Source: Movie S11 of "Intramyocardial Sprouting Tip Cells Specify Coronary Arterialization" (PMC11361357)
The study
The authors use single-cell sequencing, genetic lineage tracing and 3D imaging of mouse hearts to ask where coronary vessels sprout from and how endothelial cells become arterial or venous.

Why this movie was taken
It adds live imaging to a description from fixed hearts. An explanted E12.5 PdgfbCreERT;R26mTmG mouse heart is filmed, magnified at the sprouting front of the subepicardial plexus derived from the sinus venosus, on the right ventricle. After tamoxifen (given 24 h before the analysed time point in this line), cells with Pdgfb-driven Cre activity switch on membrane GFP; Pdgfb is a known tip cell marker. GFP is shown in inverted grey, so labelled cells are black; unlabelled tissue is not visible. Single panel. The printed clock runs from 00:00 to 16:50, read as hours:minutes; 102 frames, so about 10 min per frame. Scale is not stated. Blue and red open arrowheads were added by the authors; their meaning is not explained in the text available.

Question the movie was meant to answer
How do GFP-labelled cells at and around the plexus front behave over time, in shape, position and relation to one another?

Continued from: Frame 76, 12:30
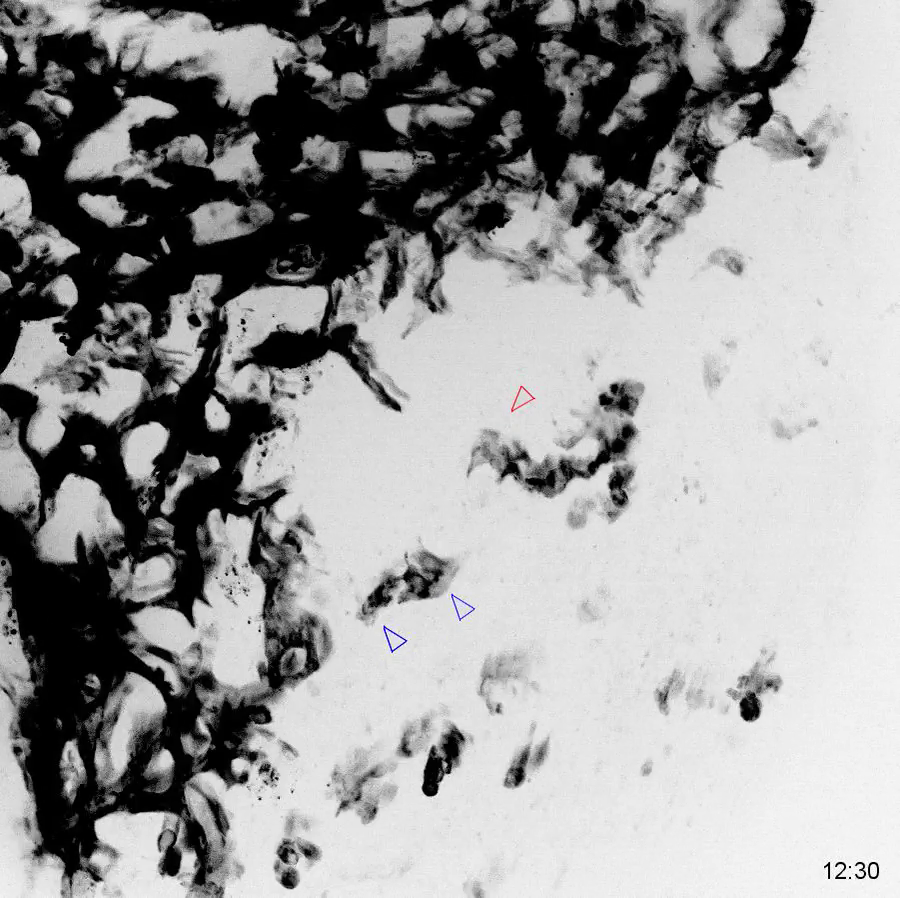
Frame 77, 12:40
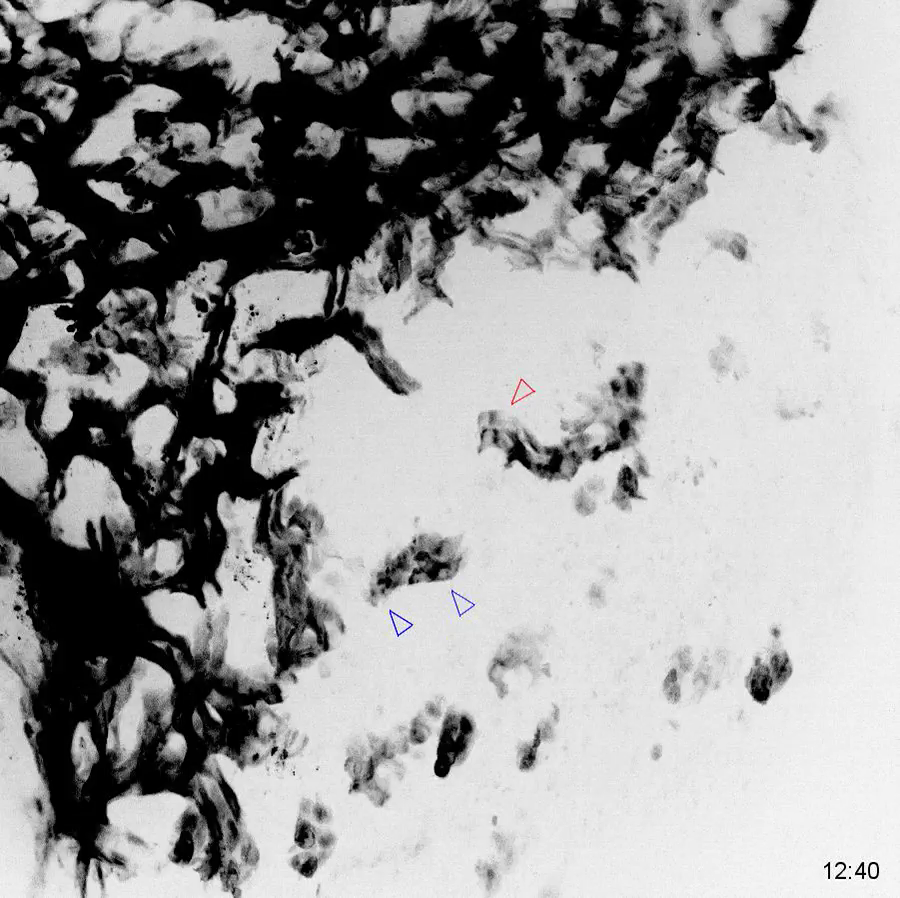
The plexus edge keeps its new contact. The bridge above the edge ring, ragged at 12:30, now looks like a continuous, more evenly labelled column running from beside the strut above it down to the ring, probably because neighbouring cells overlap and align along it. A single frame cannot show whether it has become sturdier. The ring's opening is smaller but still visible, and its wall sends a curved process outward, still short of the blue-marked cluster. The blunt sprout's tip moves little more than the tissue, so it gains no clear ground.

The isolated groups keep their partners: the blue-marked cells stay in one cluster, and the red-marked crescent remains continuous while the forked foot facing the plexus shortens. The whole field also jumps noticeably here, so a shift in position or focus may contribute to these small changes.

The two doubled cells, near the former arch and farther ahead, each now look like one compact body. Merging again within ten minutes fits adjoining cells or image doubling, not division.

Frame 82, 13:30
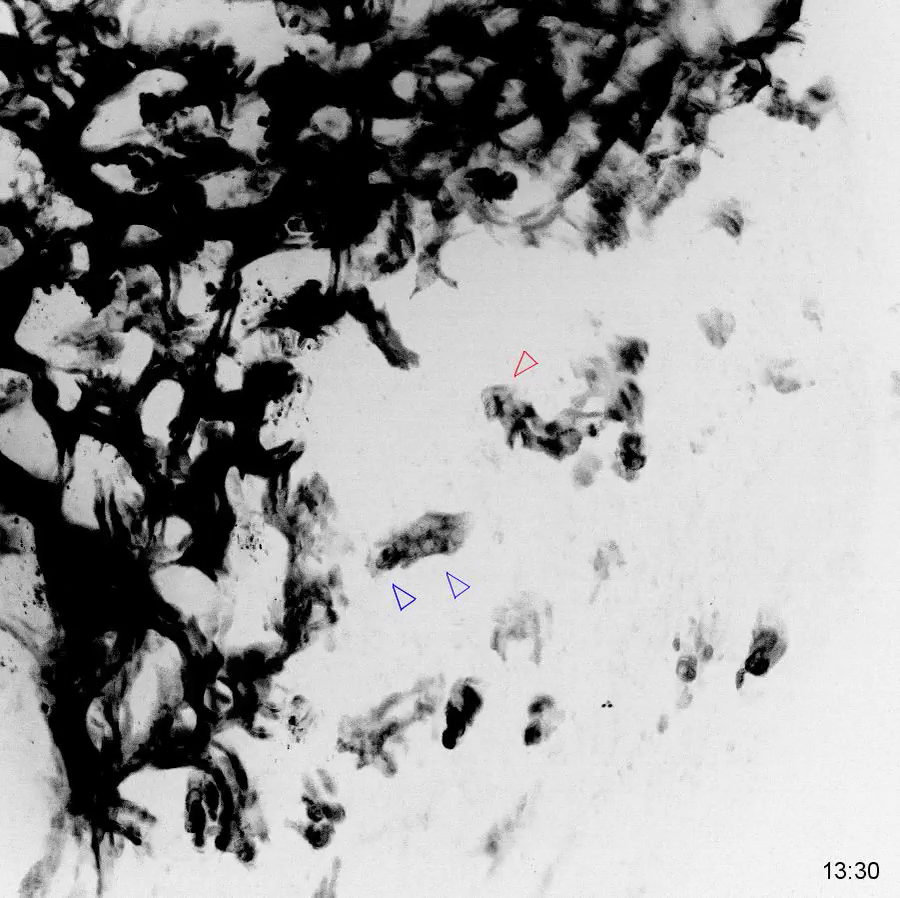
The isolated GFP-positive cells are still rearranging within their groups, and none has visibly joined the plexus. In the red-marked crescent, the separate cell below its far arm draws close by 12:50 and then lines up with it. This arm becomes a row of compact bodies, while its link to the rest of the crescent thins to fine strands, so cells are changing partners locally. The blue-marked cluster keeps its distance and smooths into a short rod, consistent with cells packing along one axis; no lumen is resolved. The compact cell farthest ahead shows two bodies around 12:50–13:00, when the cell by the former arch is also cleft, then one; adjoining cells or image doubling remain likelier than division.

The plexus also remodels in place. In the upper fringe, pale spiky cells give way to a slender arch around an opening by 13:30, beside a thickened cell, probably a new loop. A stump near the inner corner broadens into a blunt lobe. The bridge above the edge ring persists but becomes patchy and frayed. The blunt sprout again moves only with the tissue.

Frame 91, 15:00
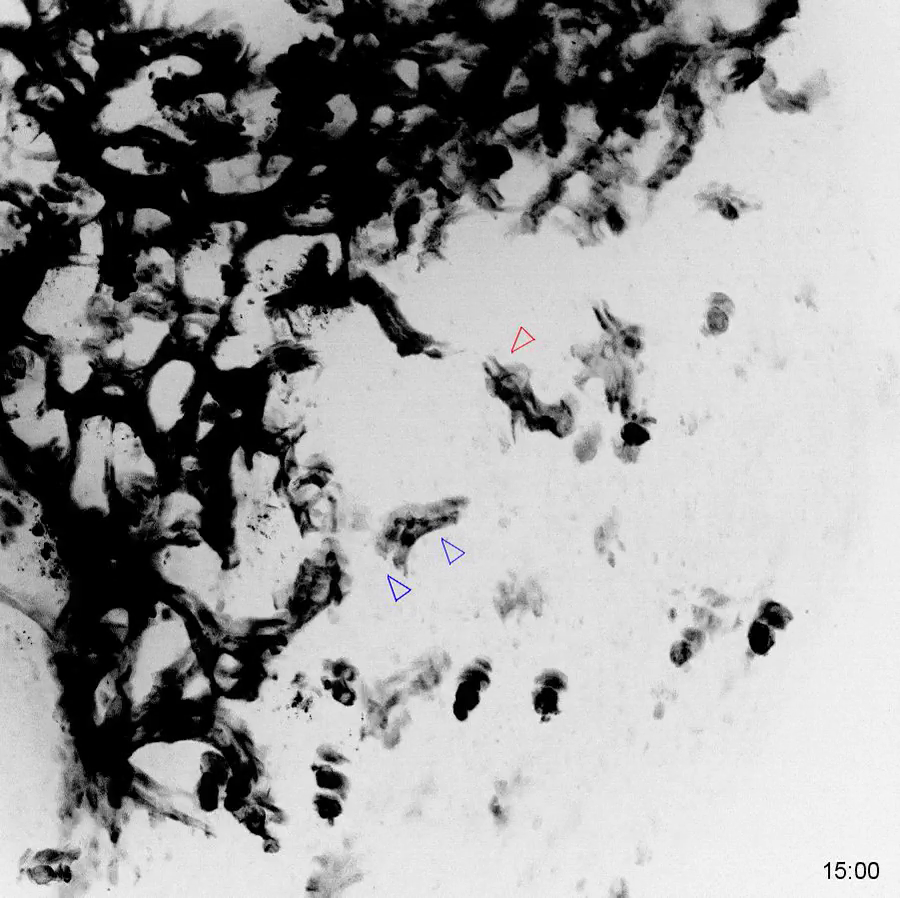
The plexus resumes its approach to an isolated group. The blunt sprout, which had already narrowed the gap to the red-marked cells before 13:00, makes little headway until about 14:30, then bends its tip toward them and draws out a fine process. By 15:00 the gap has narrowed by roughly a third again, and the marked group raises processes on the facing side. The tip gains ground beyond the tissue drift, consistent with active, possibly mutual guidance toward anastomosis, but contact is not resolved.

Meanwhile the red-marked crescent splits: its strands to the far arm are lost by about 14:20, leaving a compact piece near the sprout and a spiky one beyond. The blue-marked rod becomes forked, still separate. At the plexus edge, the bridge above the former ring breaks by 14:20, so that anastomosis was reversible.

Several distant cells again look stacked along the same direction, which shared motion during scanning could cause.

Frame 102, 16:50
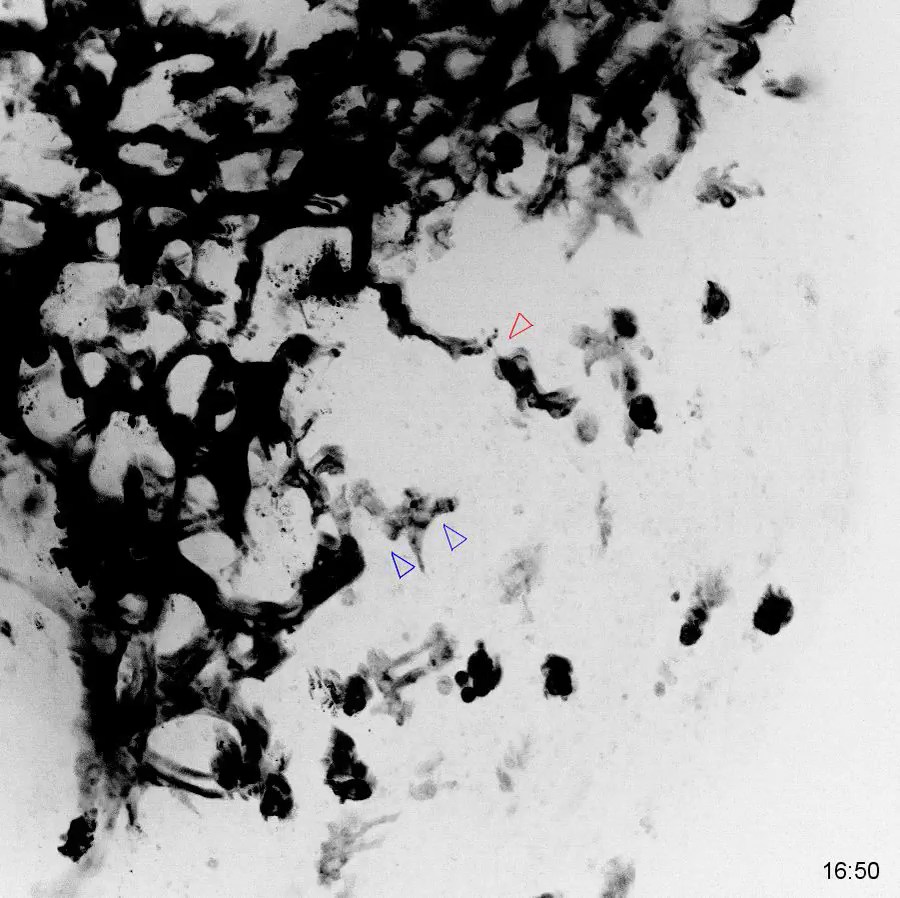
The plexus is bringing its front to the isolated groups, which look more like local building blocks for anastomosis than cells that migrate away. The red-marked group first sends two processes toward the sprout, reaching farthest at about 15:50; from about 16:00 they shrink and break into a cluster of granules, still tethered to the group by a fine thread at 16:40. The blunt sprout stays rooted and gains little ground until about 16:10, then thins and lengthens beyond the tissue drift. By 16:50 its tip meets these granules, almost against the group itself. Fusion is therefore possible but unproven, and the contact involves a fragmenting process rather than an intact one.

The blue-marked cluster grows a long, pointed process and becomes star-shaped. From about 16:10 pale cells form an apparent bridge between it and the plexus edge, still present at 16:50. This is its first visible link, but overlap at different depths could mimic it. Just below, the plexus edge consolidates into a thick, blunt strut, while the upper fringe sends out a spiky pale cell.

Beyond the red-marked group, the spiky piece splits into compact bodies. Several distant cells round up, and one carries small round blebs, possibly stress or death in the explant. The stacked cell farthest ahead is single again, so division remains unsupported.

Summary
The subepicardial plexus expands by reshaping cell contacts, and separate GFP-positive groups ahead of it become candidates for incorporation. At 00:00 labelled endothelium forms an open mesh, with a few isolated cells beyond it. The plexus then joins, breaks and rejoins neighbouring strands: a link beside the inner-corner loop is lost by 02:50 and restored as a bridge at about 05:30, and cross-links subdivide the mesh by 09:10 while the loop itself opens at about 08:10. Meanwhile isolated cells link locally: the blue-marked pair forms an arch from about 02:50, and the red-marked cell joins the compact group by 10:30. These contacts also prove reversible: the pair parts at 09:30–10:10, and the red-marked crescent splits by about 14:20. A blunt plexus sprout appears at about 10:00; its gap to the red-marked group narrows by a third by 12:30, nearly holds from 13:30 to 14:30, then closes almost completely by 16:50. An apparent bridge ties the blue-marked group to the plexus from about 16:10. Labelling strengthens and more isolated cells become visible, probably through GFP accumulation, although focus changes contribute. Neither lumens nor divisions are established: double outlines flicker, and neighbouring cells can be doubled in the same frame.

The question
The movie answers it partly. GFP-labelled cells continually extend and withdraw processes, round up, align and exchange neighbours. Marked cells ahead of the front assemble into groups (02:50, 10:30) while moving largely with the tissue, so lasting detachment and long-range migration are not seen. One pale cell appears alone ahead of the fringe at about 02:30, touches the plexus at 04:50, withdraws by 06:50 and is back in contact by 10:20, a small-scale case of recruitment. Late frames (15:00–16:50) favour convergence: the sprout nears the red-marked group, and the blue-marked group seems bridged to the edge. Fusion is unproven. The origin of the isolated cells remains open, because they are present at the start or appear in place, and unlabelled connections are invisible.

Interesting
1. The sprout approaching the red-marked group grows from the outer corner of a loop whose lower wall lets go of the neighbouring strand at about 08:10, nearly two hours earlier. That wall later heaps into the loop and looks granular by 16:50; granules already lay inside the loop from about 01:20. Loop opening may free or redirect cells into a sprout, or local death may simply coincide. Confidence is moderate to high for the opening, low for the link. Nuclear and caspase reporters, with single-cell tracking, would test it.

2. The sprout turns while the facing red-marked group raises processes (15:00), suggesting mutual guidance. Those processes then fragment (16:00–16:40) before the sprout's tip reaches them, so they may instead be withdrawing or damaged. Confidence is low, from one encounter. Ablating the group, or blocking VEGF receptors, while measuring sprout direction in drift-corrected films would test it.

3. Several isolated cells become compact and strongly labelled by 16:50, one with blebs, while the blue-marked group near the plexus stays branched. Plexus contact may support survival, or explant stress and rising GFP may explain this. Confidence is low. Viability dyes and cell counts against distance, compared with freshly fixed hearts, would help.

